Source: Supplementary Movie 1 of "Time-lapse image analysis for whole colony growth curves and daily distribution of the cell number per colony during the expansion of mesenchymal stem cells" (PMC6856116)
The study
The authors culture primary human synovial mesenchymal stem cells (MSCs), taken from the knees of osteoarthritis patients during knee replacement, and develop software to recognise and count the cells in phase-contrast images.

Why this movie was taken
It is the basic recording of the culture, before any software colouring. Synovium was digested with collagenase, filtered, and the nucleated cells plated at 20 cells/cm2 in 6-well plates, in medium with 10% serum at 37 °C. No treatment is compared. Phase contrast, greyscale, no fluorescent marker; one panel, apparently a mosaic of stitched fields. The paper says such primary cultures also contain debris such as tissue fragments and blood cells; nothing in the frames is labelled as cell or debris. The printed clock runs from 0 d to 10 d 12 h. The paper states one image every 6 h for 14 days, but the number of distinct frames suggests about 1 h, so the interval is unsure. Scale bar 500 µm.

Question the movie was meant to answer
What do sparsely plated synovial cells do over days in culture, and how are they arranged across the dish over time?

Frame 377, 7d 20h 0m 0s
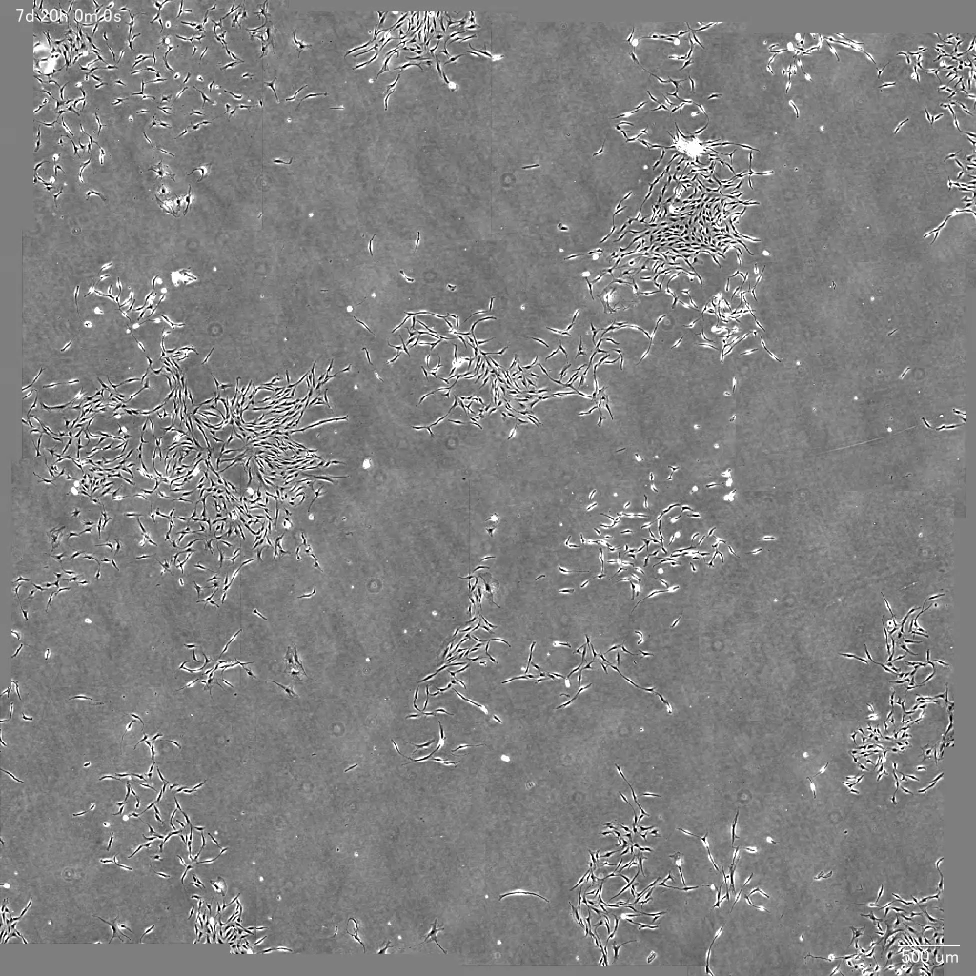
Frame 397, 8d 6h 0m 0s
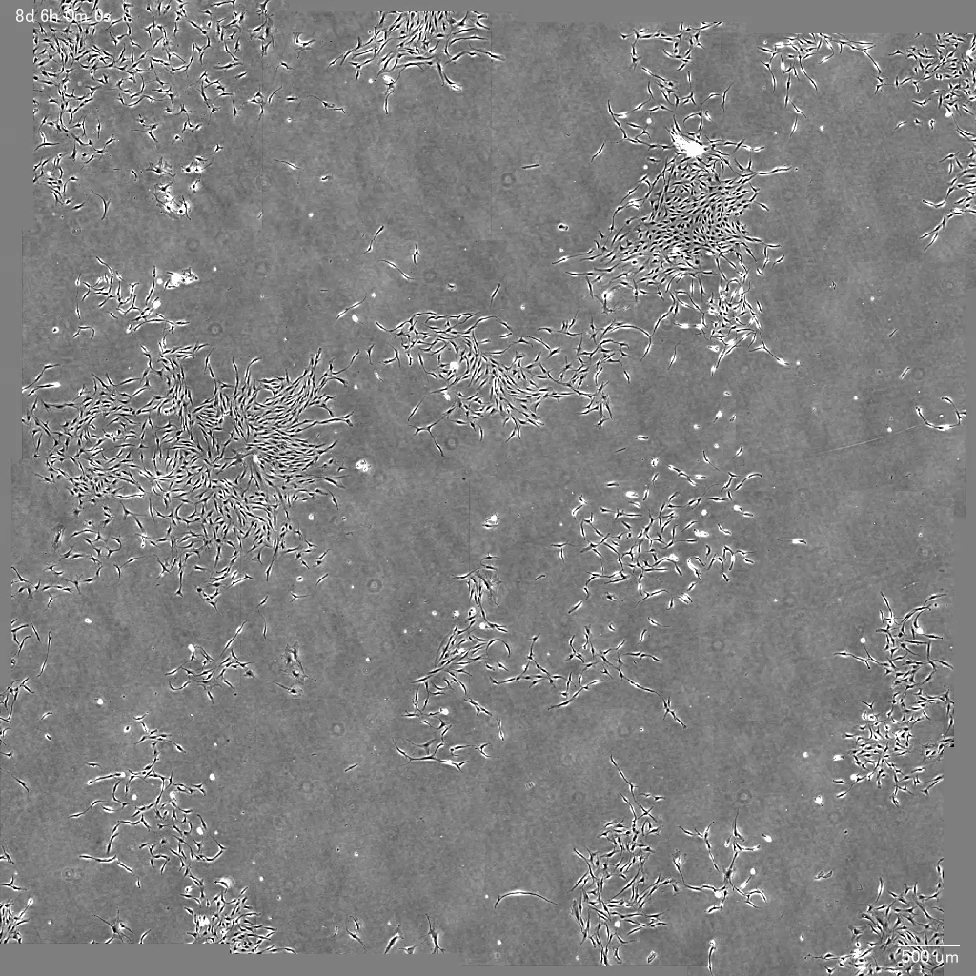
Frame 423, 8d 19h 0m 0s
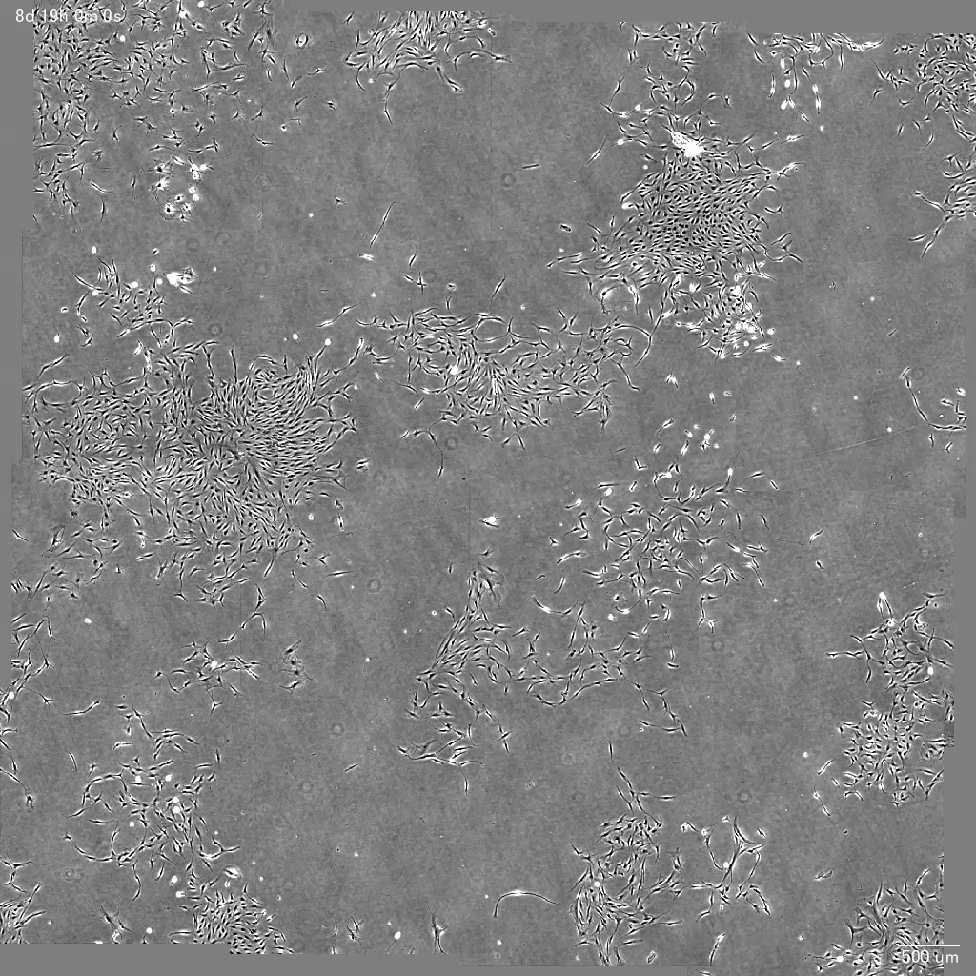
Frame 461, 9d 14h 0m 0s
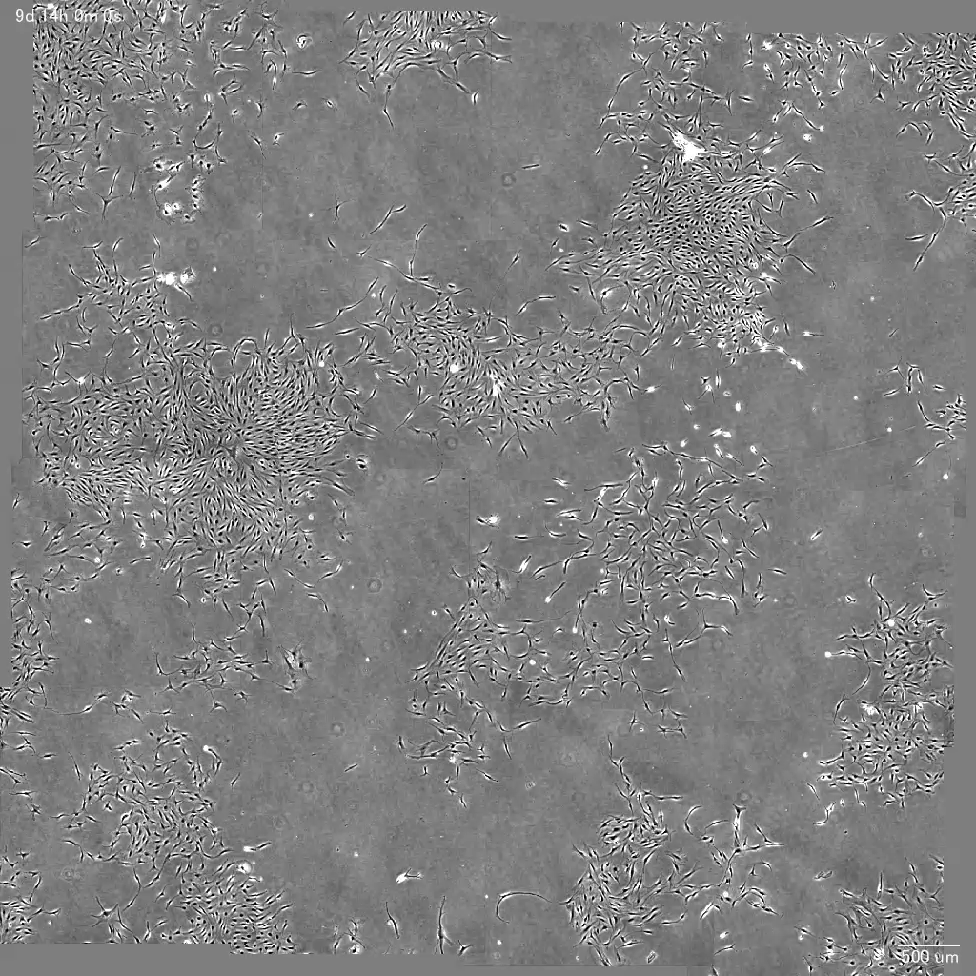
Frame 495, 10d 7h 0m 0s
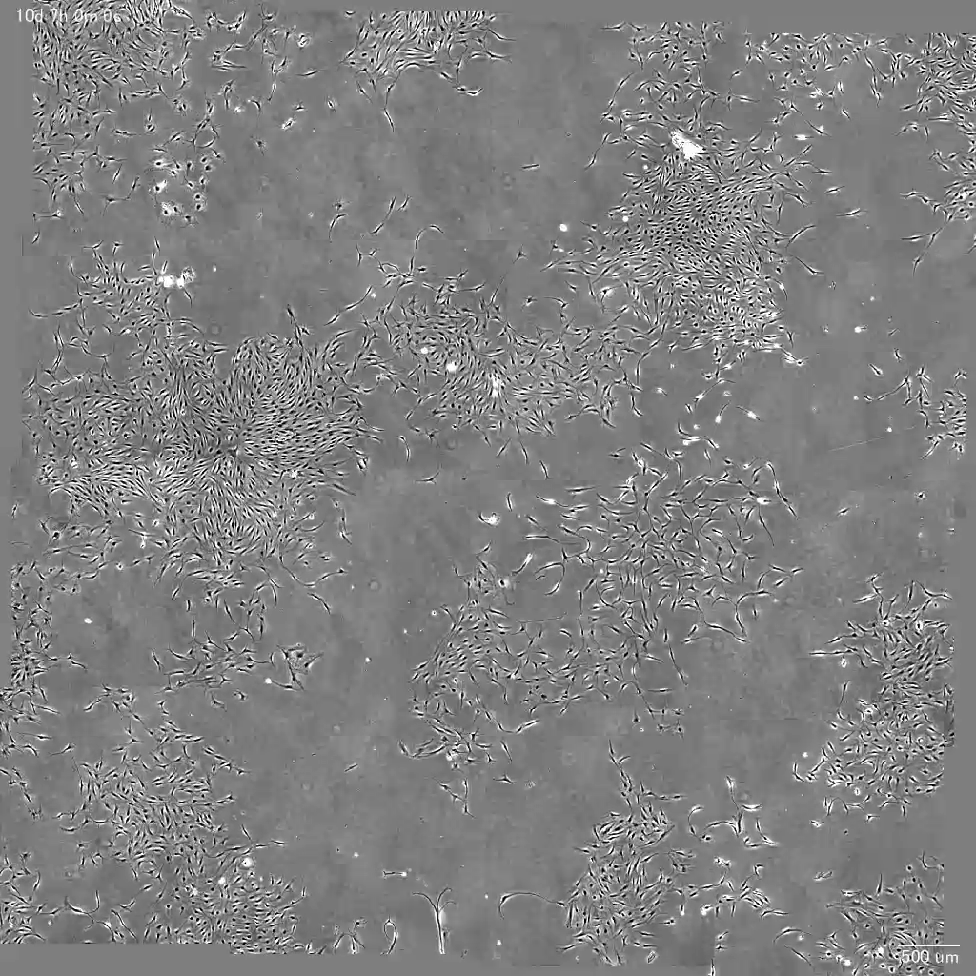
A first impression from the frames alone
A full radial fan of spindles forms at a probable meeting point of founder groups and persists. Seen: spindles in the crowded left colony come to point outward from one small core. The fan is clear by about frame 433-461 and is still there at frame 505, across the recording gap. New point: the core lies close to where the lower end of the column-shaped chain (clear at frames 217-361) met its neighbours. Notes: the authors' coloured version splits this colony into several interleaved lines. Known: crowded elongated cells behave like a nematic, and a full radial (+1) defect tends to split into two half-defects unless confinement or activity holds it. Inference: collision of clones with different alignment may set and pin the defect, so clonal history would shape tissue order. Caution: a mosaic seam crosses near the core. It could distort the centre, but it cannot easily turn spindles hundreds of micrometres away.

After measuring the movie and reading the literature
One partial fan of cells among mixed families
In one crowded colony grown from several founder cells, spindle-shaped human joint-lining cells came to point outward from one spot for at least about a day and a half, but the fan is incomplete on one side, and neither mixing of families nor closing of gaps made a similar fan elsewhere in the dish.

Two tests went against the story, so they come first. If meeting clones made fans, mixed places should be more radial; away from this core they are not (correlation -0.06, -0.06, -0.03). If closing gaps made fans, as I first proposed, other closed gaps should show them: 0 of 45 gap entries did at frame 490 and 1 of 45 at frame 505 (gaps can recur between windows). Cells around the core were also moving slowly outward, not inward, by a method that recovers a synthetic inward flow.

What is seen is one partial fan. Human synovial cells here grow as families, and the colony on the left is the one the source paper marks as nine single-cell-derived colonies. By eye its spindles come to point away from a small dark core. Radial order there rose from 0.13 at frame 317 to 0.62 at frame 505. In 4 of 4 frames tested from 433 it was the most radial dense site in the mosaic, in an inner and an outer ring, although at 433 only narrowly. A tile corner lies near, but masking the seams keeps the order at 0.46-0.57, and the fan is present on both sides of the recording jump. It is not a stitching effect.

It is not full: six of eight sectors are radial, and the two from north to west are near random. It is not a clean +1 defect: winding is +1 at one radius in 7 of 7 frames but +1/2 slightly further out, and 0 of 18 maps gave a net charge of +1. The reader's refuting outcome of separate half-defects is partly met.

The other refuting outcome, a core inside one clone, is not met: automatic colours place several lineages around it. That is coincidence of place in one case, not cause.

The most economical reading is that outward-pointing groups happened to converge here and were frozen by crowding. The east was radial first. Outward flow was high for the dish in frames 401-449 (95th percentile) but ordinary later (67th), and such flow did not predict radial order elsewhere. Cause and persistence mechanism are untested.

Radial order and pinned defects are known in other spindle-cell sheets and in bacteria (PMC8963879, PMC10019763, PMC10372565). The source paper describes no alignment; its Fig. 2 inset looks fan-like by eye. What remains is one modest example, worth testing with labelled founders.

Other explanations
1. CLONE COLLISION SETS THE DEFECT (the reader's view). About 18% as a contributor here. For: the core is not inside a single clone; effective colour number about 7, 98th percentile; blue/cyan north-east, red/green south and west. Against: lineages are intermixed, not meeting at clean fronts; away from the core S is unrelated to mixing (Spearman -0.06, -0.06, -0.03; p 0.19, 0.12, 0.54; overlapping sites), and mixed sites 35-55 px west have S from -0.22 to 0.05. Sites nearer the core share the fan (0.14-0.43). Colours are automatic and hue classes coarse. No lineage tracking by hand was done.
2. GAP CLOSURE BY INWARD GROWTH (my first explanation, lowered from 50% to about 10%). For: gaps beside the core closed by about frame 401. Against: of gaps that closed away from the core, 0 of 45 gap entries in four time windows had S of 0.45 or more within 30 px at frame 490, and 1 of 45 at frame 505 (windows overlap, so gaps can recur). The core gap itself had S only 0.17-0.20 at its own centre at 490. Flow in frames 345-401 was +0.07, +0.06, +0.12 px per 4 frames in three rings, outward not inward, with a method that recovered a synthetic inward flow.
3. ANCHOR: a dark patch and a bright rounded body near (237,450) in frames 417-489. About 10%. Against: the body is not visible at 501 while the fan remains; the patch may be a result.
4. SEAM: tile corner about 14 px from the core. Masking seams leaves S 0.46-0.57 from frame 433, and the fan is there after the recording jump. Under 3% for the fan; the core centre stays uncertain and raw tiles were not available.
5. ORDINARY RADIAL COLONY about its centre: at this colony's centroid S is -0.16 to 0.17; at seven other colony centres -0.40 to 0.32. Under 10%.

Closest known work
Nearest opened: PMC8963879, bacteria. Same: several colonies around an empty area leave a radial aster. Different: non-motile rods with measured inward flow; here motile human cells, an incomplete fan, and flow that is outward, so its mechanism is not supported here.
PMC10372565 (opened): fibroblasts radial about +1 cores imposed by ridges; here nothing imposed.
PMC10019763 (opened): stationary +1/2 defects with pile-up in myoblast sheets, attributed to matrix; notes integer asters in the same cells when confined.
PMC8478414 (opened): radial fibroblasts at the rim of printed discs.
PMC8767198 (opened): spindle cells in a disc hold two +1/2 defects.
PMC12518141 (opened): half-defects in endothelium under flow.
PMC6447157 (opened): time-lapse of marrow stromal colonies; passages found do not treat alignment.
PMC8220479 and PMC7612693 could not be opened; known only through citations.
LEFT AS NEW: one example of a partial, composite fan at a mixed-lineage place in an unconfined human mesenchymal colony.

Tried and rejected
My own gap-closure explanation: tested after the first draft and not supported. First velocity map: returned zero, replaced by sub-pixel matching that recovered synthetic inward flow of -0.64, -1.31, -2.18 as -0.66, -1.30, -2.14 px. First cell-free measure missed gaps visible by eye, replaced (finds 80% of a known empty area). First null map admitted empty areas, repeated on dense areas. Late-frame seam search was dominated by cells. Shift across the jump: whole-frame estimate zero, two debris patches gave (5,-2) and (2,-2) px, so re-registration is not established. Single +1 charge: not stable. Not run: hand lineage tracking, raw tiles, an independent culture.

